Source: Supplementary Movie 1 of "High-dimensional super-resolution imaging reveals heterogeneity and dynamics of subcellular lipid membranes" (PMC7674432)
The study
The authors stain the lipid membranes of living human osteosarcoma U2-OS cells with one dye, Nile Red, and image them with Spectrum and Polarization Optical Tomography (SPOT). This optically sectioned structured-illumination method records intensity, emission colour and polarization response together.

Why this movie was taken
It is a time-lapse of two U2-OS cells in the late stage of division, with no drug or genetic treatment described. The same field is shown in three panels. Left, Intensity (grey): Nile Red signal, showing membrane shape. Middle, Emission Ratio (magenta 0.2 to yellow 0.9): longer- over shorter-wavelength emission; higher means more polar lipid. Right, Modulation Depth (purple 0.5 to green 0.7): polarization response; higher means more ordered lipid. Nile Red stains many membrane compartments, so colour in the maps reports lipid properties, not a specific organelle. Frames are 3 s apart; the printed clock runs from 0 to 252 s. Scale bar 5 µm.

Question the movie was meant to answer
How do the shape, lipid polarity and lipid order of cell membranes behave over time during late cell division, and do they differ between structures?

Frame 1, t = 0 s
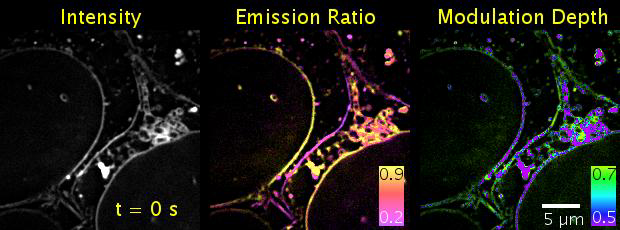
These are two living U2-OS cells late in division, when daughter cells normally complete their nuclear envelopes, redistribute ER and vesicles, and separate their plasma membranes. Nile Red enters all of these membranes. Its emission shifts with local polarity, and its polarization response reports how tightly the lipids are aligned. In other cells, sterol and sphingolipid make the plasma membrane more ordered and less polar than ER-derived membranes. The experiment asks whether such differences exist here and persist as membranes move.

At 0 s the two nuclei are probably already rebuilt: each large, dark, rounded compartment is bounded by a smooth, continuous envelope, with no condensed-chromosome shape visible. Small rings inside one nucleus may be envelope infoldings. The cells meet along a plasma membrane boundary with a low emission ratio and mostly high modulation depth, so its lipids are less polar and more ordered. The nuclear envelopes show high ratio and lower modulation, consistent with their continuity with the ER. Ring-like vesicles and other membranes crowd the cytoplasmic wedge beside one nucleus; they are mostly disordered but mixed in polarity. A very bright, disordered body nearby remains unidentified. No furrow or midbody is clear here, so the stage rests on the authors' description.

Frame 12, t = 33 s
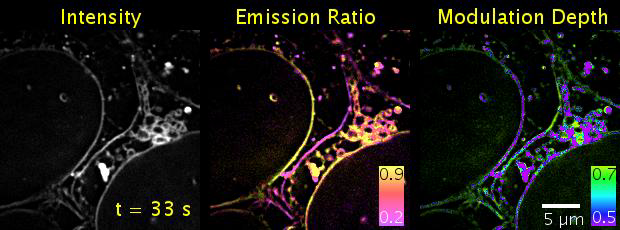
The cells are rearranging their internal membranes within seconds while the large boundaries stay put. Both nuclear envelopes and the cell-cell plasma membrane keep nearly the same outline, so no furrowing or abscission is visible. Small vesicles in the surrounding cytoplasm change position from frame to frame, probably through motor transport plus diffusion, though some may simply leave the optical section. The packed ring-like compartments beside one nucleus shuffle locally without dispersing, as if crowded or tethered there. Beyond the second membrane boundary, one rounded body separates from a bright cluster between 12 and 18 s and remains apart, which could be either loss of contact or fission.

The plasma membrane stays low in polarity and mostly ordered, while the envelopes stay polar and less ordered, so both differences persist over this half minute. The moving cluster's polarity reading fluctuates both ways; motion during sequential exposures could cause this, so it is weak evidence for lipid remodelling.

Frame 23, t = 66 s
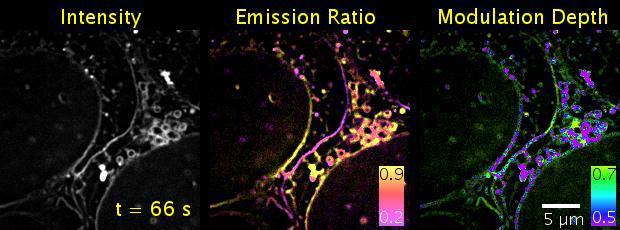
Up to 60 s the cells keep moving organelles around an almost fixed framework of nuclear envelopes and plasma membrane. The bright bodies beyond the second membrane boundary gather into one compact cluster by 45 s, then stretch and turn. The body that separated earlier probably rejoined them, which favours loose contact over true fission, though it could have left the section. A bright round body beside the packed rings wobbles within about 0.8 µm until 48 s, then moves about 1.5 µm by 60 s, consistent with brief motor-driven transport or release from a tether.

By 66 s the whole field differs at once: the envelopes dim, faint spots appear over both nuclei, and the plasma membrane sharpens. A small focus shift explains this better than simultaneous remodelling of every compartment. Even so, the plasma membrane remains less polar and generally more ordered than the envelopes, so the contrast persists in what is probably a slightly different plane.

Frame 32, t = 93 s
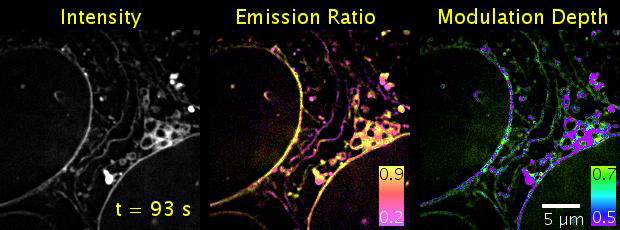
The two cells begin to pull apart. Their plasma membranes hold together as one smooth line until 84 s; from 87–90 s the line splits into two thinner, wavy membranes, probably one per cell, with a gap that persists at 93 s. Both keep a low emission ratio, as expected of plasma membrane rather than ER. Modulation along these dimmer lines is patchier but still mostly above that of the vesicle cluster.

Both cells' interiors move away from the junction at the same moment. Between 84 and 93 s the left nucleus's near edge recedes about 1.2 µm and the ring inside it shifts the same way by about 0.5 µm, while the right nucleus's edge recedes about 0.5 µm in the opposite direction. The envelopes stay sharp, and the spots over the nuclei have already faded by 84 s, so a change of plane explains this poorly. Release of adhesion or contraction of both cells could drive it; the movie reports neither. No furrow or midbody is visible, so abscission is not shown.

The packed rings now form a lattice with larger lumens, still mostly polar and disordered; swelling or fusion is possible but unproven. The envelopes remain more polar than the boundary membranes.

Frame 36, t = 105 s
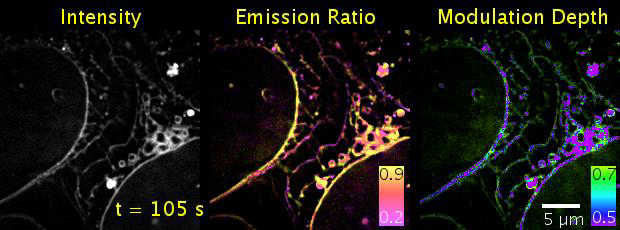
The cells keep separating, more slowly. The gap between the plasma membranes widens from about 1.5 µm at 96 s to 2.2 µm at 105 s along a line through the junction, and both membranes retreat. The left nucleus's edge recedes a further 0.8 µm, carrying its internal ring along, and the right nucleus's edge about 0.5 µm the other way. A fast start followed by slowing resembles elastic recoil after a restraint is lost, though no tension is measured. The left membrane fades along its upper stretch.

By 105 s a thin, straight strand crosses the gap from a kink in the left plasma membrane to the bend in the right one, probably where the two membranes stayed attached.

Thin, polar strands also run from the left nuclear envelope into the cytoplasm and change shape every few seconds. They are probably ER tubules, since the ER is continuous with the outer nuclear membrane. In the right cell, another strand links the membrane bend to a small polar spot from 96 s onward, and could be an ER contact or an endocytic tubule.

The bright cluster folds from an elongated into a compact shape without dispersing, and the lattice keeps separate lumens, so fusion gains no support. Both plasma membranes remain less polar than the envelopes.

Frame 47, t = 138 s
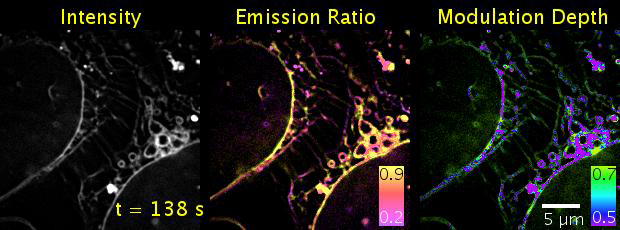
The separating cells draw thin membrane links across the growing gap. By 111–117 s several nearly parallel strands cross it at an angle. One can be followed from 105 s: it runs between a pointed kink in the left plasma membrane and the right cell, and lengthens from roughly 2.4 to 5.4 µm by 138 s as its two anchors move apart. That favours retraction fibres or tethers pulled from persistent contacts over filopodia growing across. In other cells, neighbours that move apart can leave membrane bridges that become tunnelling nanotubes (PMC13237313), but continuity between these two cells is not shown.

The strands' mostly low-to-intermediate emission ratio resembles plasma membrane. Their high modulation fits too, though weak signal inflates that reading.

The gap along the junction reaches about 4 µm by 123 s. The right cell's lower membrane bend retreats about 1.5 µm toward its own nucleus while fading. The left nucleus's edge recedes about another 0.7 µm and the right's about 0.4 µm, slower than before, and the left envelope stays sharp. A second ring appears inside the left nucleus at 132 s, so a slight change of plane may add to the motion.

Polar, probable ER strands from the left envelope extend and then shorten or leave the plane. The lattice shows clearer, rounder lumens but stays polar and mostly disordered, still unlike the strands.

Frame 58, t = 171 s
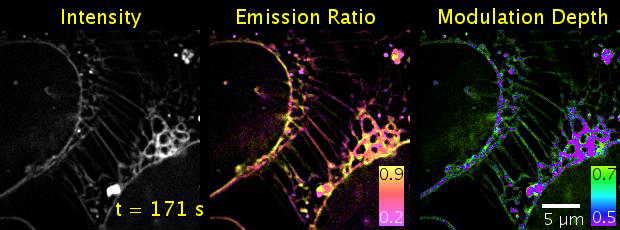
The gap between the cells is now bridged by a fan of thin, straight strands, more continuous than at 138 s. By 156 s several run from the left cell's margin toward the right cell's lattice and lower edge, and they stay nearly parallel through 171 s. Their straightness and the pointed membrane nodes at some ends suggest tension, as expected of retraction fibres or tethers drawn out between separating cells. Their mostly low-to-intermediate emission ratio resembles plasma membrane.

Separation has slowed to a creep: the left nucleus's edge recedes about another 0.4 µm and the right's about 0.2 µm. The right cell's lower membrane still draws back about 1 µm toward its nucleus, and its line beside the lattice fades by about 156 s. Small ring vesicles there remain until about 147 s and are lost by 153 s. The left envelope broadens somewhat and a diffuse haze spreads inside its lower edge, as expected of an obliquely cut envelope, so a change of plane may also bring more strands into view.

The lattice keeps separate lumens and low order. The bright cluster loosens into several round bodies by 165–171 s, showing it is an aggregate. The bright body beside the right nucleus falls from an emission ratio near 0.8 to about 0.66, possibly because its less polar part turns into view. The left envelope also reads slightly less polar, but its oblique cut makes lipid remodelling doubtful.

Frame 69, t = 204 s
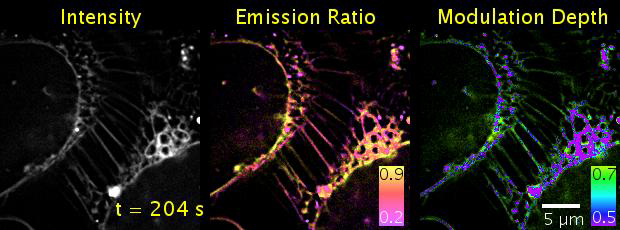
The strands linking the two cells are lasting structures that slip in and out of the optical section. Around 183 s much of the fan fades, while the left envelope sharpens and the haze inside that nucleus weakens; by 192–204 s the strands return along nearly the same paths, with the envelope softer again. This reversal strongly favours a brief focus shift over strands breaking and reforming. Their straightness and stable anchor points still suggest tensed retraction fibres or tethers.

The strands are not uniform in lipid polarity: the brightest lower ones read intermediate, the fainter upper ones lower. This could reflect composition, but weak signal makes it uncertain. Most still read more ordered than the lattice, which deforms during the shift and then largely recovers its separate lumens, so part of its earlier reshaping was probably also optical.

The bright cluster beyond really does rearrange, compacting by 186 s and then stretching into a dimmer column of round bodies by 198–204 s, consistent with loosely attached organelles being moved or partly leaving the plane.

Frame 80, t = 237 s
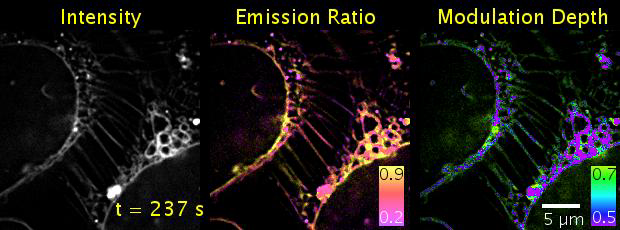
The cells hold the bridging strands under what looks like steady tension while small organelles beside them keep rearranging. The strands keep nearly the same paths and anchor points for another 33 s. The longer of the brightest pair dims and reads more polar around 216–222 s, then recovers by about 234 s, so this is more likely a focus effect than lipid remodelling.

Differences between strands last longer. The upper strands stay less polar (ratio about 0.3), the bright middle pair mostly intermediate (0.45–0.6), and most of the lowest group more polar (0.7–0.8), close to the envelopes; the outermost low strand is intermediate. Since faint strands read both high and low, weak signal alone explains this poorly. I would therefore qualify the earlier plasma-membrane identification: some lower strands may contain or be ER-like membrane. Their high modulation is weak counter-evidence, because faint signal inflates it.

One organelle does change lastingly. The bright, disordered body beside the right nucleus falls from a ratio of about 0.6 to below 0.5, far from its earlier, highly polar reading. Its less polar part may be turning into view as the polar part leaves, or its lipids may be changing.

The lattice's separate lumens deform slightly but persist without clear fusion, and its membranes remain disordered. The distant cluster shrinks from a column of bodies into a smaller, dimmer group by 237 s, through compaction or loss from the plane.

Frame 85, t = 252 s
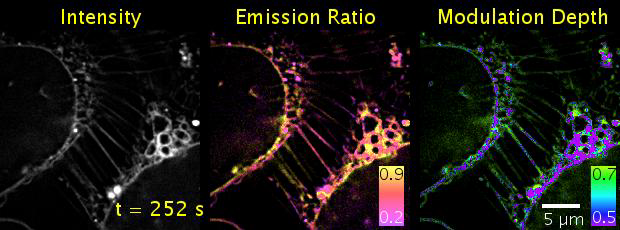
The cells end the movie with the bridging strands still stretched along the same paths, while organelles beside them rearrange within seconds. The bright, disordered body at the edge of the right cell's nucleus, already two-lobed at 237 s, resolves into two touching round bodies at 252 s. It is therefore probably a pair of organelles, perhaps lysosomes or lipid droplets, pivoting apart, although fission is possible. Its emission ratio stays low, near 0.46. The distant cluster lengthens again by 243 s, so its shrinkage by 237 s was reversible. The lattice's largest lumen rounds up slightly without clear fusion.

The longer middle strand reads less polar again at 252 s, within its earlier fluctuation, while most of the lowest group stays more polar.

Across the movie the two cells pull apart, their facing nuclear edges having receded about 4.3 and 2 µm in opposite directions, and strands are left between them. Lipid properties mostly follow the structure rather than its motion: the lattice stays polar and disordered, the brightest strands read more ordered than it, and polarity differs among strands. The bright body, which turned less polar, is the clearest exception. Neither abscission nor coordinated lipid remodelling is shown.

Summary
Nile Red enters every membrane, so the signal follows both the position of each compartment and the packing of its lipids. At 0 s two large nuclei already have smooth, polar, less ordered envelopes. Between them, less polar, more ordered plasma membrane forms the cell-cell boundary. Vesicles and bright clusters shuffle within seconds, probably through motor transport and diffusion. A brief focus shift passes at about 66–81 s.

From 84–90 s the cells separate. The boundary splits into two membranes, and the gap reaches about 2 µm by 105 s and 4 µm by 123 s. By 252 s the facing nuclear edges have receded in opposite directions, about 4.3 µm on the left and 2 µm on the right. Marks inside the left nucleus move 2–2.7 µm with it, and its envelope stays sharp through the fast phase, so focal drift cannot be the main cause; a modest change of plane may add later. Motion is fastest in the first 10 s and then slows to a creep, like elastic recoil after a restraint is lost. What released it is not shown.

A strand crosses the gap by 105 s and several by 111–117 s. They lengthen as the cells part, form a fan by 156–171 s, dim around 183 s, probably through focus, and persist to 252 s. They are probably retraction fibres or tethers drawn from lasting contacts. Such bridges can become tunnelling nanotubes in other cells (PMC13237313). No furrow, midbody or abscission is shown.

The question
Largely answered for space, partly for time. Differences between structures are clear: the plasma membrane reads about 0.3–0.4 in emission ratio and 0.58–0.60 in modulation, the envelopes about 0.75–0.83 and 0.54, and the ring lattice about 0.7 and 0.53. The brightest strand matches the plasma membrane in order. Dimmer strands read higher still, but weak signal inflates modulation, so their order is uncertain.

Over time, shape changes far more than lipid properties: membranes separate and organelles move, yet the lattice stays within about 0.05 in ratio. Two readings drift. The left envelope falls from about 0.83 to 0.63 while the right one changes less, perhaps because the left is cut more obliquely. A bright body beside the right nucleus falls from about 0.8 to 0.46 after 150 s. No coordinated shift accompanies separation. With two cells and no interphase comparison, nothing here can be assigned specifically to late division.

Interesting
1. Bridging strands differ in polarity (204–252 s): upper ones read about 0.3, the middle pair 0.45–0.6 and most of the lowest 0.7–0.8. They may differ in sterol content, or some may contain ER. Middle strands read more polar when they dim, so focus affects the value, but faint strands read both high and low. The difference is moderately certain, its cause uncertain. Labelling plasma membrane, ER and actin, then depleting cholesterol, would test this; a cytoplasmic dye and laser cutting would test continuity and tension.

2. The ring lattice beside the right nucleus gains larger, rounder lumens as the cells separate, the larger ones going from about 0.5 to 0.9 µm². Swollen mitochondria, endosomes, macropinosomes or dilated ER could explain this, as could light or dye stress or a changed plane. Confidence in true enlargement is low to moderate. Mitochondrial, Rab5, LAMP1 and ER markers, z-stacks and lower light doses would help.

3. The bright body beside the right nucleus changes from mostly polar to mostly less polar and resolves into two bodies at 252 s. A less polar part was attached to it from 0 s, so the parts may simply turn or leave the plane, or lipid may be exchanged. The drop is fairly certain, its cause uncertain. Lysosome and lipid-droplet markers in z-stacks would separate these.

4. Small rings and a curved membrane inside the left nucleus persist to 252 s and move with it. They may be envelope infoldings, or membrane trapped during nuclear reassembly. Lamin and ER markers, or correlative electron microscopy, would show whether they connect to the envelope.

